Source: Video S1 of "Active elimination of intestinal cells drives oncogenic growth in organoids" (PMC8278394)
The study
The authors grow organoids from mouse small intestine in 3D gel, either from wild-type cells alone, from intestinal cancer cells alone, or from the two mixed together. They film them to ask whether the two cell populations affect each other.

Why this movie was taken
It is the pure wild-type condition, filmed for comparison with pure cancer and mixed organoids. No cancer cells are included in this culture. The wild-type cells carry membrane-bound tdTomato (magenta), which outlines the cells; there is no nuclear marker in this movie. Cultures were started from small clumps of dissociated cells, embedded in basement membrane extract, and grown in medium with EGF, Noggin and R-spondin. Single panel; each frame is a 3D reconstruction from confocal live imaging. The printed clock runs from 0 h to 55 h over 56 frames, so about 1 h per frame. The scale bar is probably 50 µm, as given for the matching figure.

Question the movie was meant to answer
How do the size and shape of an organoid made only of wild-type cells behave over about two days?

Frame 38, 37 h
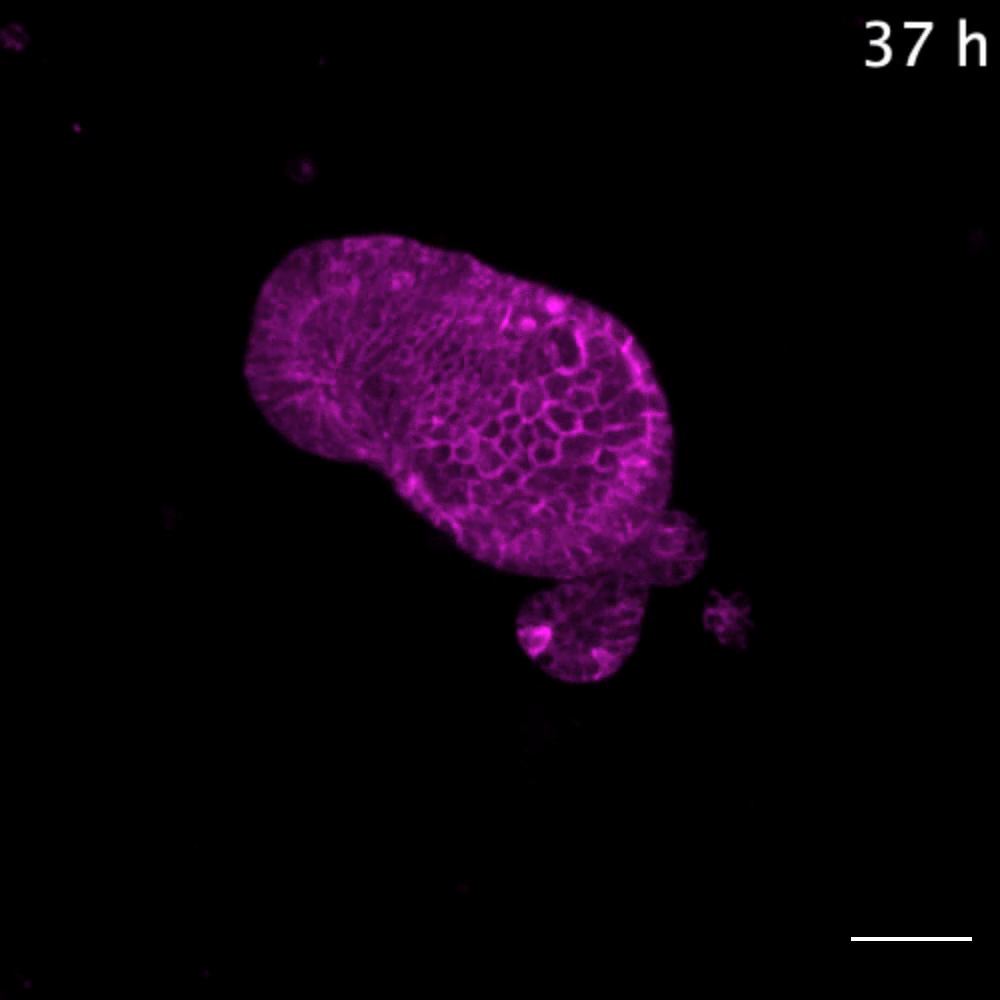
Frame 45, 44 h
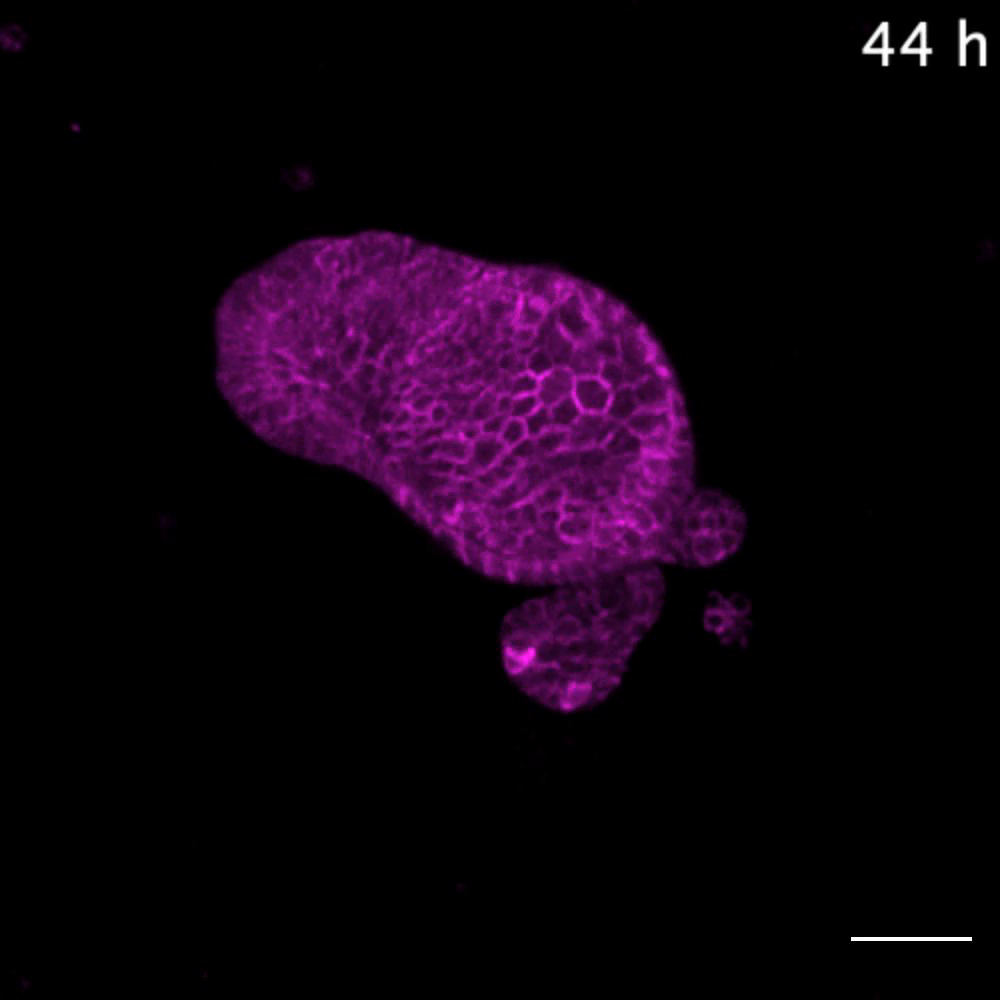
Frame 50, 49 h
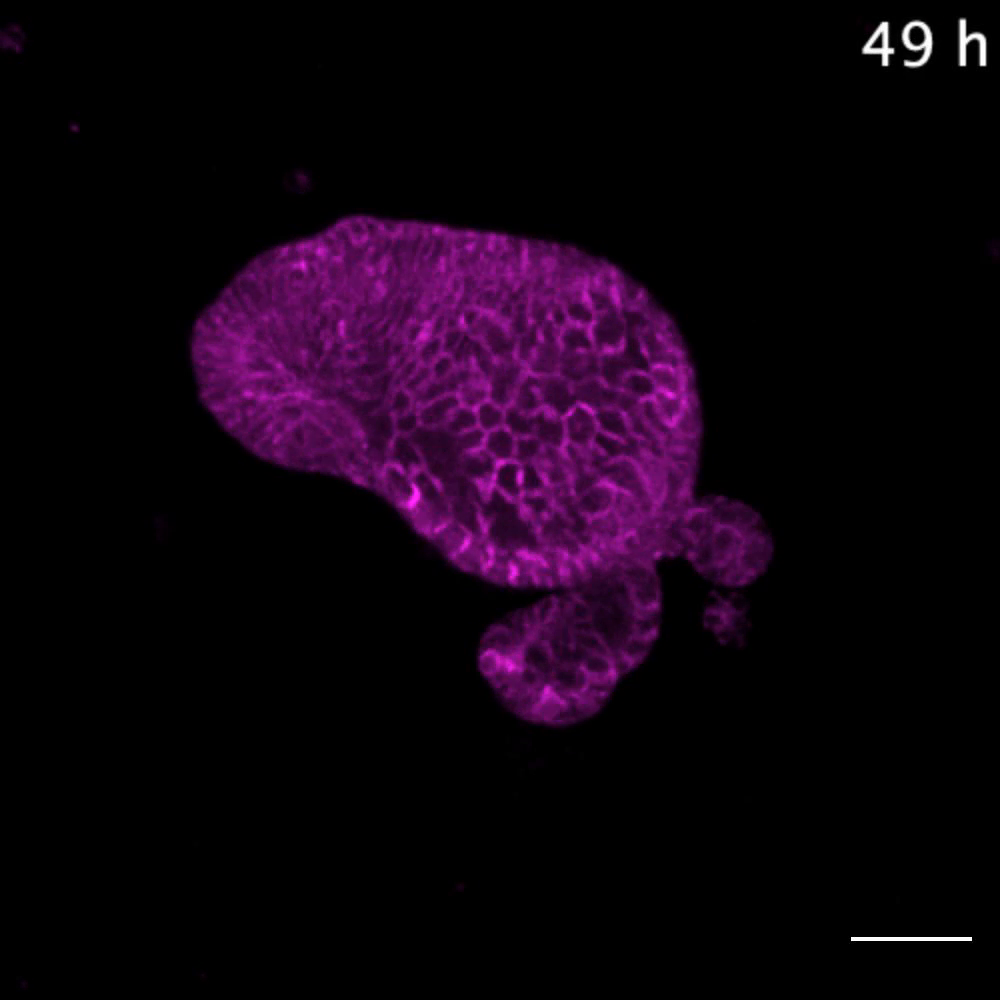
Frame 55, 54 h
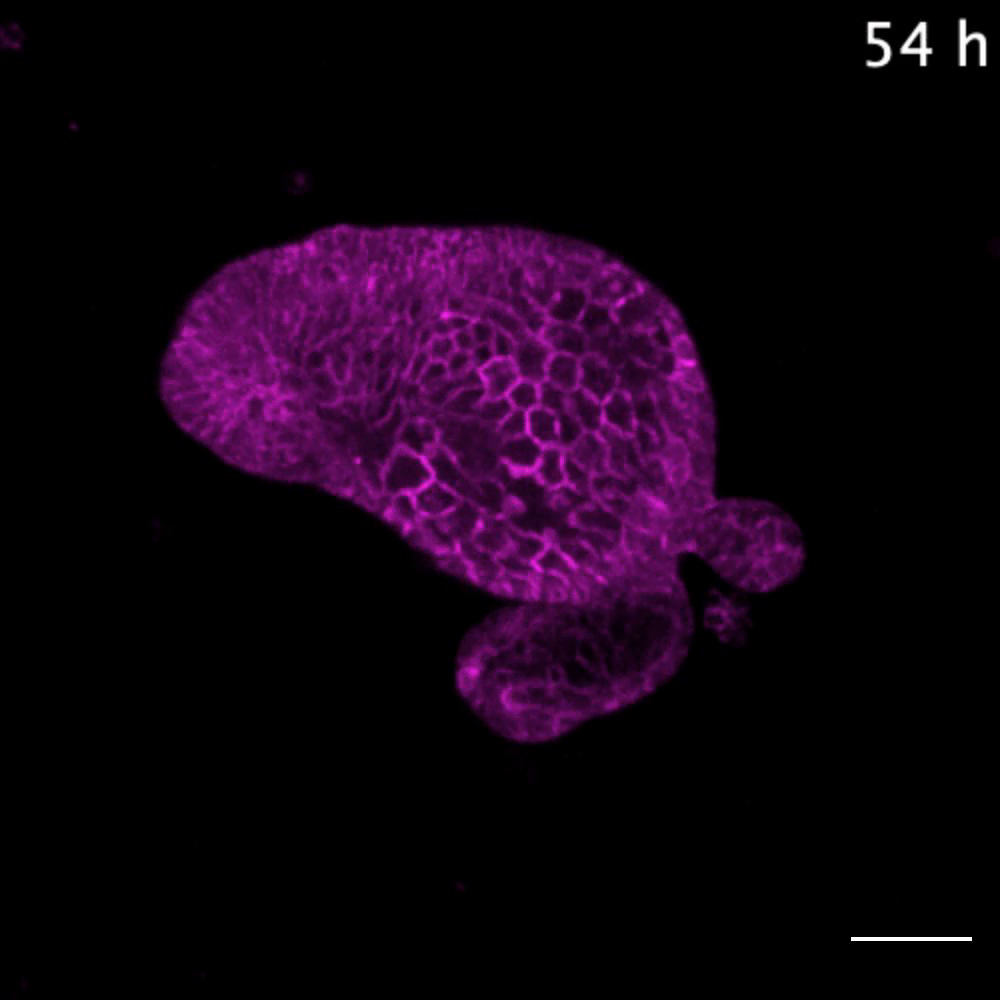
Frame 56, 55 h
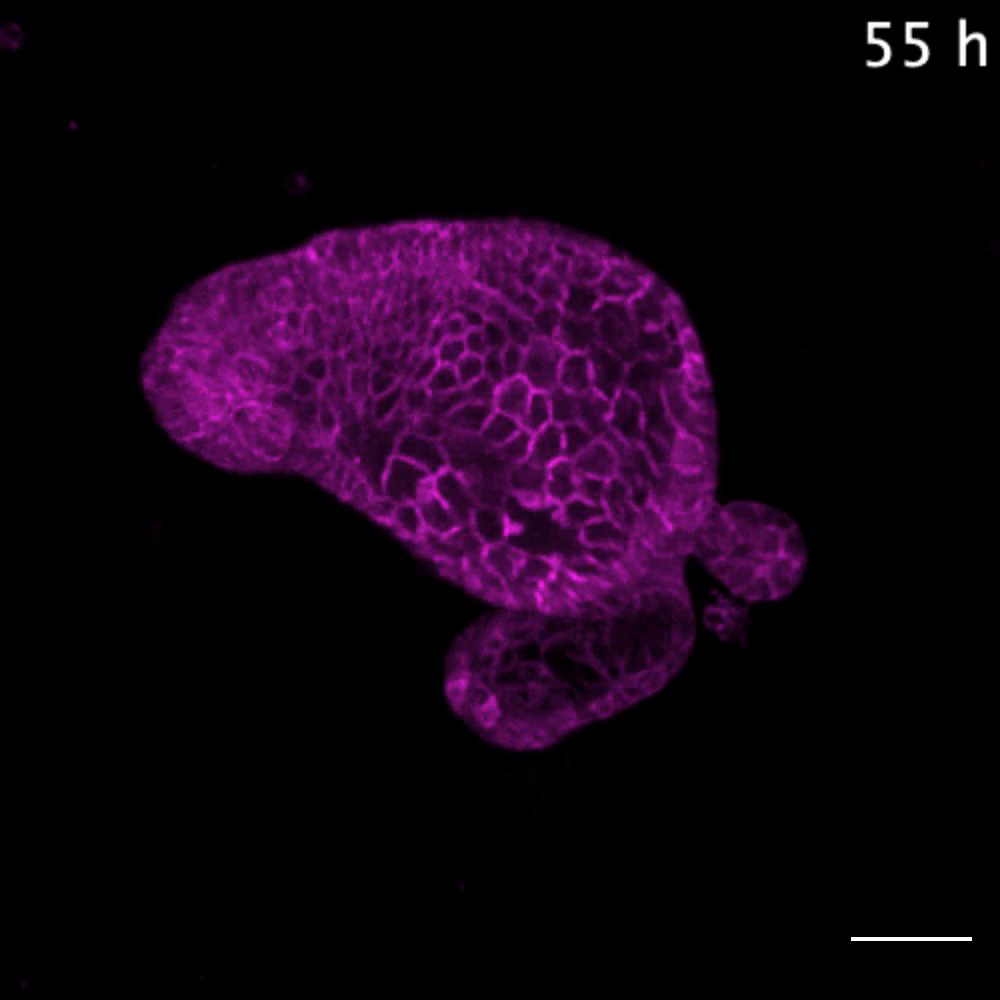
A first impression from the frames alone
The small bud enlarges behind its bright-cell tip, not between the bright cells. Seen: from about 36 h to 51 h the two bright cells stay close together near the bud end, roughly 20-30 µm apart by eye and if anything closer late. Over the same period the bud grows from a small lobe into a sac 80-100 µm long whose dim interior opens first in the stalk. Inference: added length enters through the stalk by division, recruitment of body tissue or luminal fluid, while the tip keeps its geometry. If the bright cells are Paneth cells, they would mark a quiet crypt base with growth just above it. The projection could hide separation in depth.

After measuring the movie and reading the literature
Gut-organoid bud lengthens behind its bright-cell tip
In one bud of one mouse gut organoid, two bright cells stay together near the tip while the bud doubles in length, and most of the visible stretching lies behind them; this fits known crypt growth, and the flat view cannot show how the length was added.

The deciding tests could not be run: there are no 3D stacks, no nuclear marker and no stain for the bright cells. Everything below concerns one bud, one pair of bright spots and a flat projection.

Within that limit the observation is right. From 36 to 55 h (frames 37-56) the bud goes from 54 to 117 µm long while the two bright spots go from 25 to 15 µm apart. The measurement can detect separation: in the preceding eight hours the spots moved from 16 to 25 µm apart, about as fast as the bud grew. So the pattern is not a property of the bud's whole life. The early link of the second spot is also ambiguous by up to 10 µm in several frames.

Dense image flow, checked on a synthetic 6% stretch, agrees in direction. Axial stretch is about 1.1 at the tip and 1.3-1.4 in the stalk for 36-42 h, and about 1.0 against 1.7-2.5 for 42-55 h. It also limits the claim. In 42-48 h the contrast is small (1.15 against 1.25), with one zone behind the tip at 1.09, and the flow-tracked spots converge by only about 20% rather than 40%.

The interpretation holds in part. Most visible lengthening lies behind the tip, but the tip does not keep its geometry. The line joining the cells turns, the second cell leaves the silhouette, and tissue bulges beyond it. Roll of the bud could do this and shorten the projected distance. How length is added is untested: division, inflow of body tissue and lumen swelling all remain possible, probably together.

The source paper's own stains count against a quiet base. Replicating and dividing cells fill the bud lobes in Figure 3A, and LGR5 cells lie at bud ends in Figure 5A. Non-dividing Paneth-like cells among dividing neighbours at the crypt bottom are already described by 3D tracking (PMC9708068), and firm anchoring of Paneth cells at the base in PMC4922642. The paper shows this bud in Figure 1D without comment. Figures 4, 6, 7 and most supplementary pages were not opened.

No other movie repeats the measurement (0 of 5 testable). One mixed control organoid shows a similar layout by eye.

I conclude that this is a correctly seen case of ordinary crypt elongation, about 60% likely. A 3D distance that stays constant or grows after 36 h would show the convergence to be projection.

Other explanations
The rivals below can act together, so the figures need not sum to 100%.

1. Rotation or roll of the bud. For: B leaves the outline, the A-B line turns, the tip patch narrows. Against: it is unlikely alone to double length and raise projected area 3.4-fold, and stalk stretch exceeded tip stretch in 37-43, when A-B hardly changed. As the whole explanation about 10%; as a cause of much of the late A-B shortening about 55%. Untested without depth.

2. Lumen inflation and cell spreading with little added cell number. For: the dim interior expands, most in frames 53-56. Against: nothing decisive; wall and lumen cannot be separated. As main driver about 25%.

3. Body tissue pulled into the stalk. For: the neck-side zone stretches 1.3-1.7 times, so it is mobile. Against: no landmark was followed across the neck, which the body overlaps. About 15%.

4. Spot B is not one cell throughout. For: several peaks in frames 36 and 39-41. Against: flow from frame 43 ends about 13 px (5 µm) from the manual point at frame 56. Wrong early link about 20%.

5. Bleaching, saturation or splicing. Frames 1-2 are near-duplicates and bright pixels decline early, but frames 37-56 show no isolated jump. Under 3%.

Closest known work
Nearest: PMC9708068 (opened at passages). Every cell in mouse organoid crypts was tracked in 3D for up to 65 h. Same: non-dividing Paneth-like cells at the crypt bottom, lineages expanding from there, division rare beyond 60 µm from the bottom. Differs: nuclei and lineages rather than bud length or bright membrane cells; division lies near the bottom rather than in the stalk. What is left as new is only a projected tip-versus-stalk stretch measurement in one bud.
PMC4922642 (opened at passages): Paneth cells are stiffer and more adhesive at the crypt base. Same: base cells held in place. Differs: about fission.
PMC11999871 (abstract opening only): lumen volume and tension shape crypts; bears on rival 2.
PMC5702049 (abstract opening only): placement of sister cells after division in organoids.

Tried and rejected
Outline arcs between A and B jump between frames and the left neck is covered by the body, so they are not relied on. The axial intensity profile gives only a weak order of lumen opening. Single flow-tracked stalk points were replaced by grid fits with forward-backward checks. Paired-cell tests in mmc4-mmc8 failed for want of comparable buds or cells. 'The tip keeps its geometry' was rejected. Convergence of the cells as a 3D event was not accepted, since roll could produce it and flow gives half the size.

